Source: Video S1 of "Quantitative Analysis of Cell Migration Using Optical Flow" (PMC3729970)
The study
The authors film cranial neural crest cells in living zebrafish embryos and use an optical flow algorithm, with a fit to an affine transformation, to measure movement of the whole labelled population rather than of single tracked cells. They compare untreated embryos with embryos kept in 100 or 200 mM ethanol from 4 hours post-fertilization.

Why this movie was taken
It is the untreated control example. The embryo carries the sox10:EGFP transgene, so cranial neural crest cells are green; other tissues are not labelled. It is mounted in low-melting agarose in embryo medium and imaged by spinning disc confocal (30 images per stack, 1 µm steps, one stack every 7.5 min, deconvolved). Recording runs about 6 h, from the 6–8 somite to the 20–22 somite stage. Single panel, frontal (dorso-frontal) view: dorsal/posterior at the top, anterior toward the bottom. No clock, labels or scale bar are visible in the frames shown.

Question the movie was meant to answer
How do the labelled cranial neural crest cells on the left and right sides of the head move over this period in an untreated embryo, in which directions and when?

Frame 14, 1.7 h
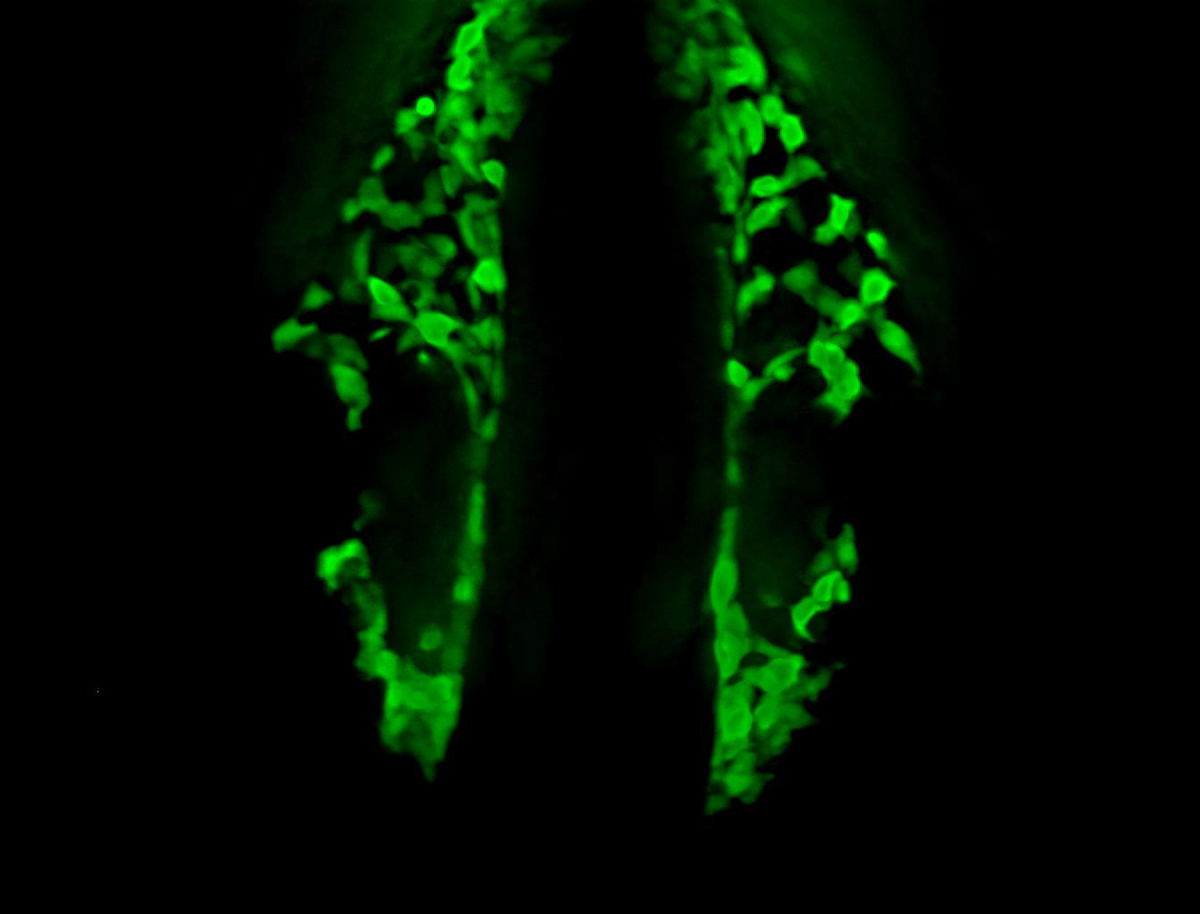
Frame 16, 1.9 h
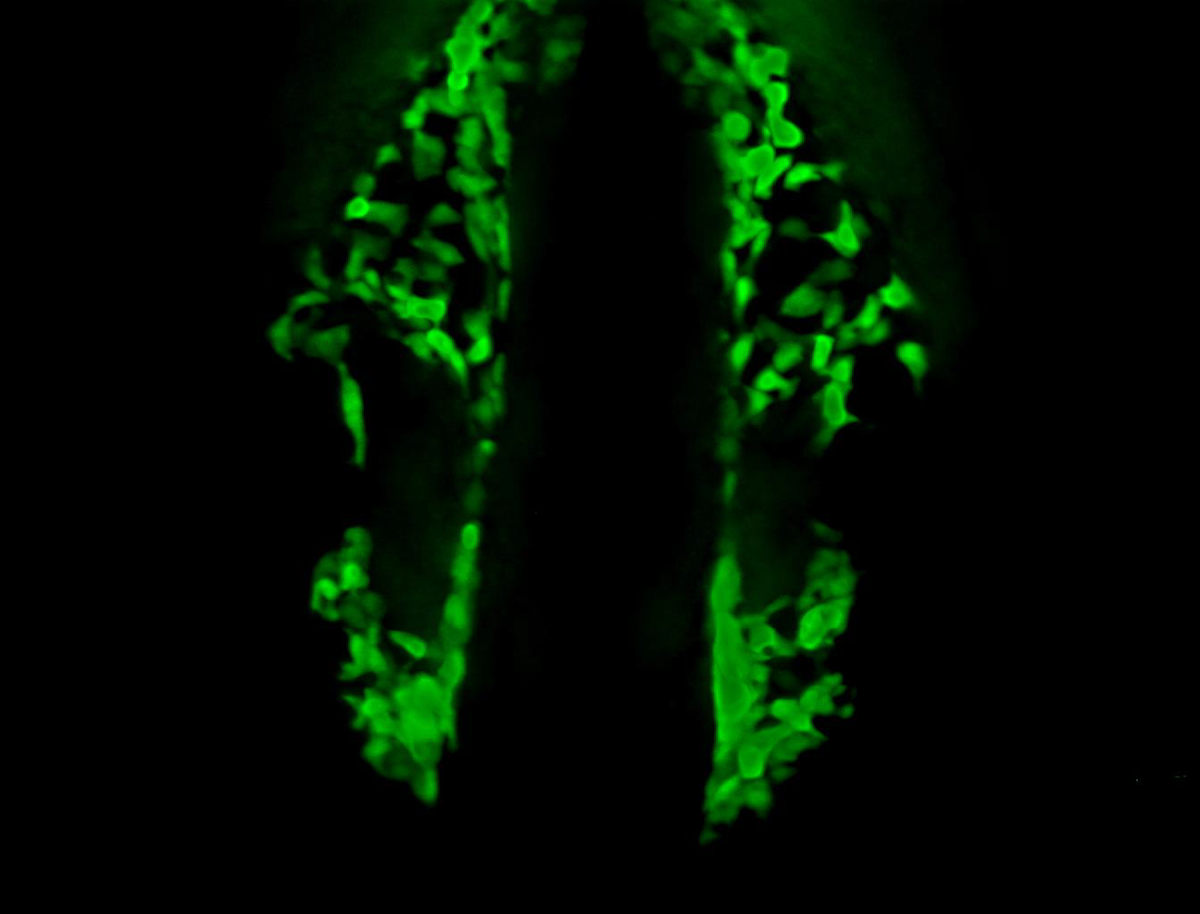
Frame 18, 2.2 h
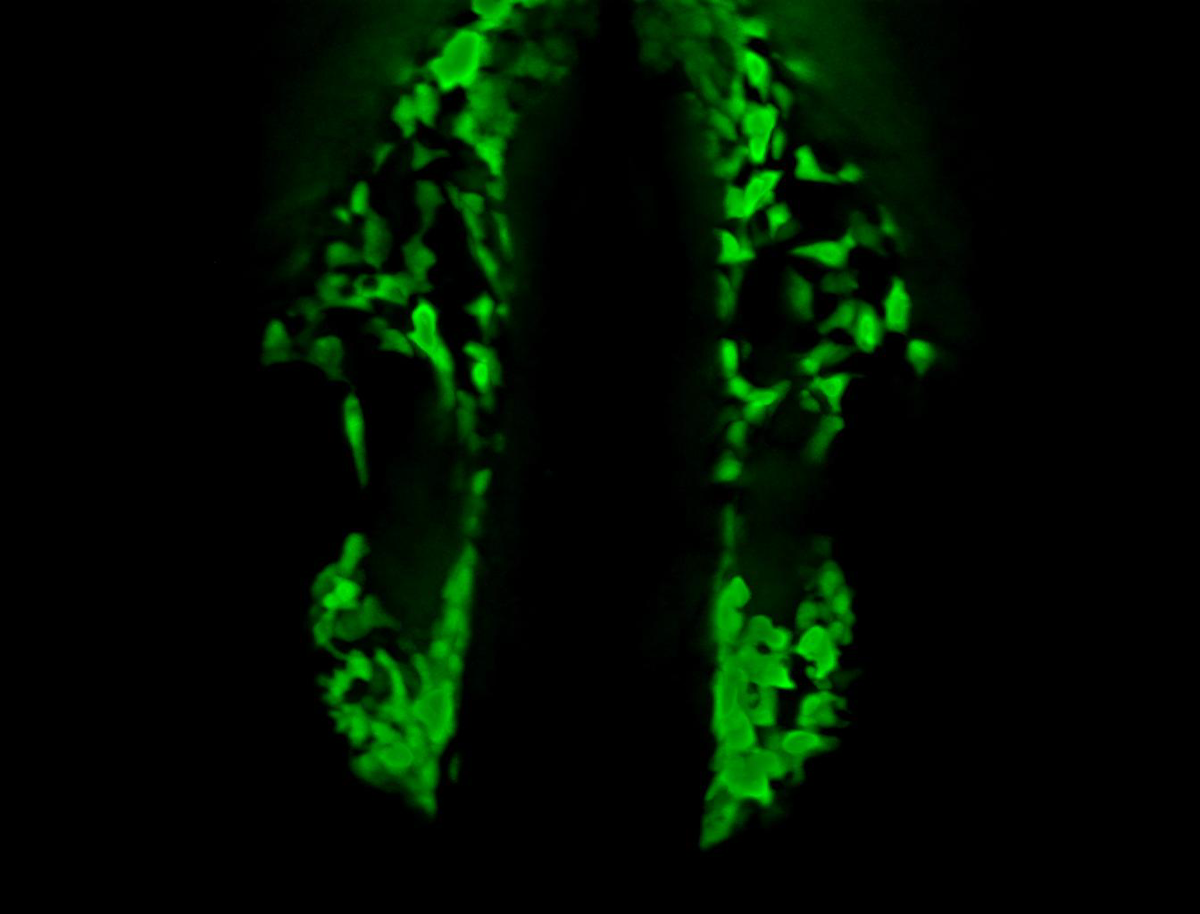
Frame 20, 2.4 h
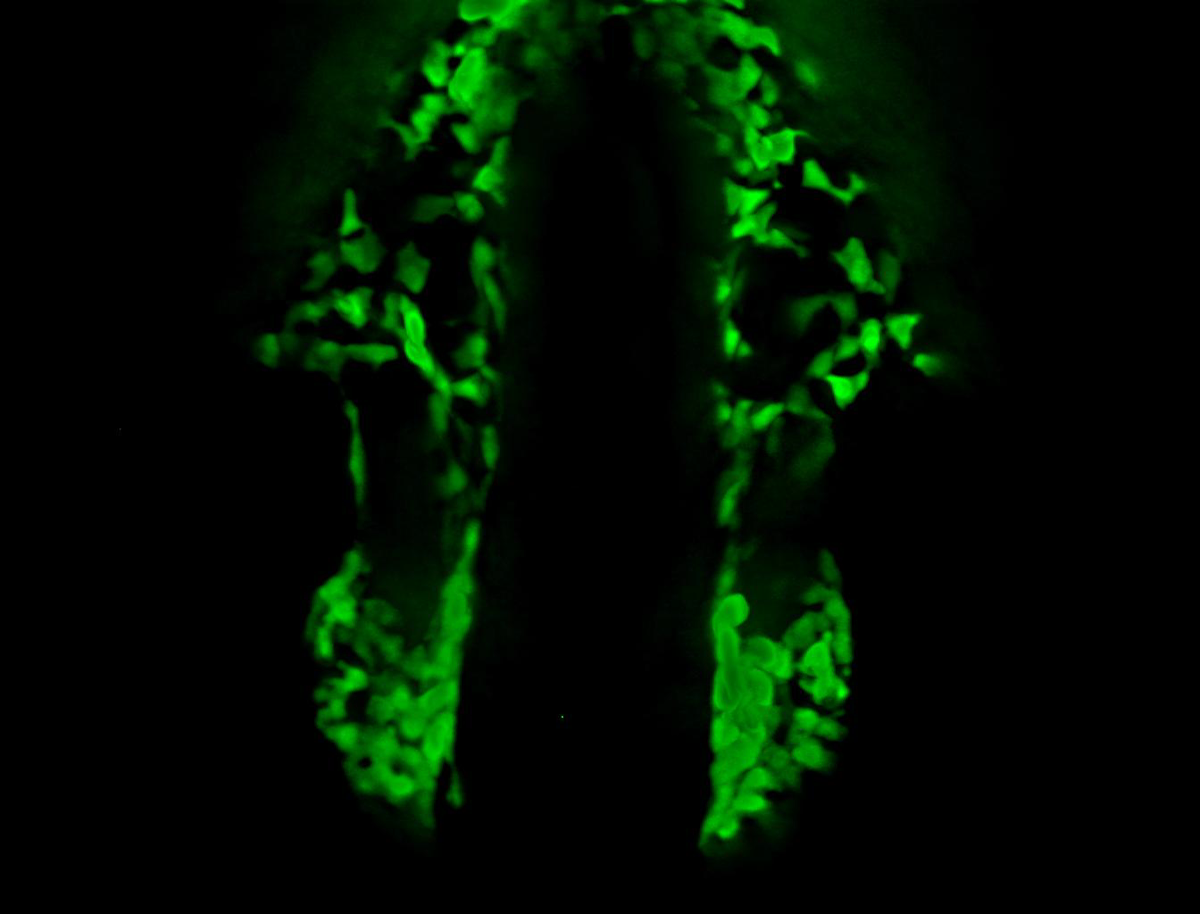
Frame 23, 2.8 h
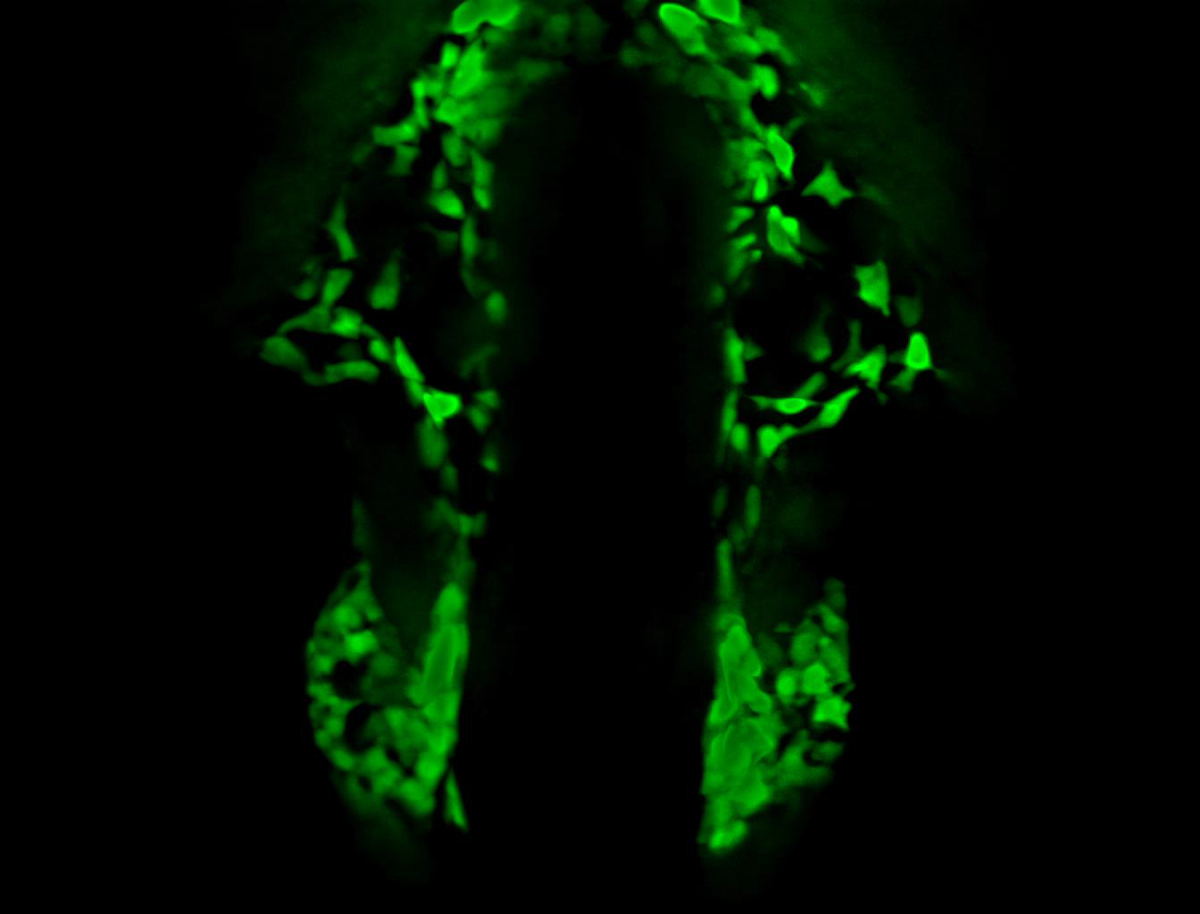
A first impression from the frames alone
The left lobe's outer corner stays fixed for hours while the lobes empty, suggesting an exit out of the imaged volume. Seen: the outermost point of the left lobe stays within about one cell length of the same place from about 1.5 h to the end, although cells change shape and turn over there. Between about 1.5 and 4 h both lobes thin from crowded groups to sparse strings. Only sparse cells are seen entering the eye-brain corridor, and the front mainly compacts. Established: mandibular crest behind the eye moves ventrolaterally into the first pharyngeal arch. Inference: many lobe cells may turn down at this corner and leave the 30 µm stack, so a still edge could hide steady flux and a planar optical flow measurement would miss it.

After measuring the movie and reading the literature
A few crest cells leave past the eye
In one untreated zebrafish embryo the left outer corner of the migrating cell sheet barely moves while its tip cell is replaced twice, and tip cells at the outer corners fade from view, but these few losses are far too few to be shown as the reason the sheet thins.

The proposed exit from the imaged volume cannot be tested directly here: only projections are supplied, without depth, lineage or photoconversion. What follows rests on one untreated embryo.

Cranial crest first gathers behind each eye as a triangular lobe. The first reader suggested that the left lobe's outer corner stays still because many cells leave there. The still corner is real but one-sided. The left tip creeps about 20 px, less than a cell, between frames 13 and 48; the right tip moves out about 45 px by frame 31, then falls back. No image edge explains the left corner.

Three cells hold the left tip in turn. The first two dim and are replaced by about frame 31; the third stays to at least frame 44. On the right about two tip objects fade. The surrounding lobe keeps its brightness, so bleaching is not the cause. Leaving focus is the likeliest cause, but loss of GFP or death is not excluded.

A validated motion measure narrows the 'steady flux' idea. Left interior cells clearly outpace the edge only in frames 22-31: 3.2 [2.0, 4.3] against 0.6 px per frame. Before that they cannot be separated, and afterwards the difference is slight or absent.

The proposed scale is not supported. Left lobe area falls 45% and about 11 objects disappear between frames 13 and 34, against two tip losses seen. A rough budget puts the corner at a tenth to a quarter of the loss, but it fails its own control. Redistribution forward and dorsally, and sinking within the lobe, both remain open. Forward flow and growing fronts favour the first; the right dorsal area does not grow and the measured lower outflow is small, which count against it.

Both ethanol movies show cells going out laterally and fading, most plainly the lateral arm round the eye at 200 mM. Neither has a fixed tip, and there is no second control.

The paper plots the lateral motion (Figs 2A8, 3B, 5A, 6), so its planar method does not miss it altogether. It cannot see depth, and I found no discussion of that in the text read. The route itself is published: crest migrates laterally and ventrally round the posterior optic cup at this stage (PMC7044464), and two crest waves to the eye have been tracked (PMC7323998). This is ordinary biology with a small caution about reading edges in projections.

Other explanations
1. Redistribution causes most of the thinning. For: border cells move 6-8 px/frame anteriorly at f13-27 and the fronts, and the left dorsal cluster, grow. Against: fronts plateau by about f22 while lobes thin further; the right dorsal area does not grow; measured flow out of the left lobe's lower edge at f13-22 (14.9) is less than flow in at the top (33.3); no identities tracked. About 50% as the larger share.

2. Cells sink or dim throughout the lobe. For: loss exceeds all measured planar fluxes and faint out-of-focus cells appear. Against: that budget fails its control. About 45% as a substantial contributor; compatible with rival 1.

3. The corner cells just stay. True on the left after about f31, false for f13-31. About 10% as the whole account.

4. Tip cells die or lose GFP. No fragments seen at fading tips; the paper reports about 0.4 TUNEL-positive crest cells per control embryo, at 24 hpf. Debris-like dots lie inside the left lobe at f14-15. About 15%; not excluded.

5. Bleaching or an image edge: rejected for the early thinning, tip fading and this corner.

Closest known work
Nearest: PMC7044464 (opened in passages). Four-dimensional imaging at 12.5-24.5 hpf shows crest touching the posterior optic vesicle, moving anteriorly between brain and eye, then migrating 'laterally and ventrally to surround the posterior and ventral optic cup'. Same tissue, period and route. What is left over here is only that a shallow projection can show a nearly still edge while two tip cells are replaced.

PMC7323998 (opened in passages): early crest spreads over the proximal eye surface; later dorsomedial clusters are seen by 18 hpf. Matching these to the thinning lobe and dorsal cluster is my inference.

PMC3601810 (abstract only): crest tracked to the nasal cavity, the anterior branch.

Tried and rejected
Two dense optical-flow attempts failed. Block matching replaced them and passes a synthetic-shift control, though real cells also change shape, so real accuracy is lower. Its interval test weakened my first reading: steady flux past a still edge holds clearly only for f22-31 on the left. The intensity budget failed its control. Object counts merge touching cells. Automatic tip values on the right after f37, and in the ethanol movies, jump between objects and were not used as tracks.

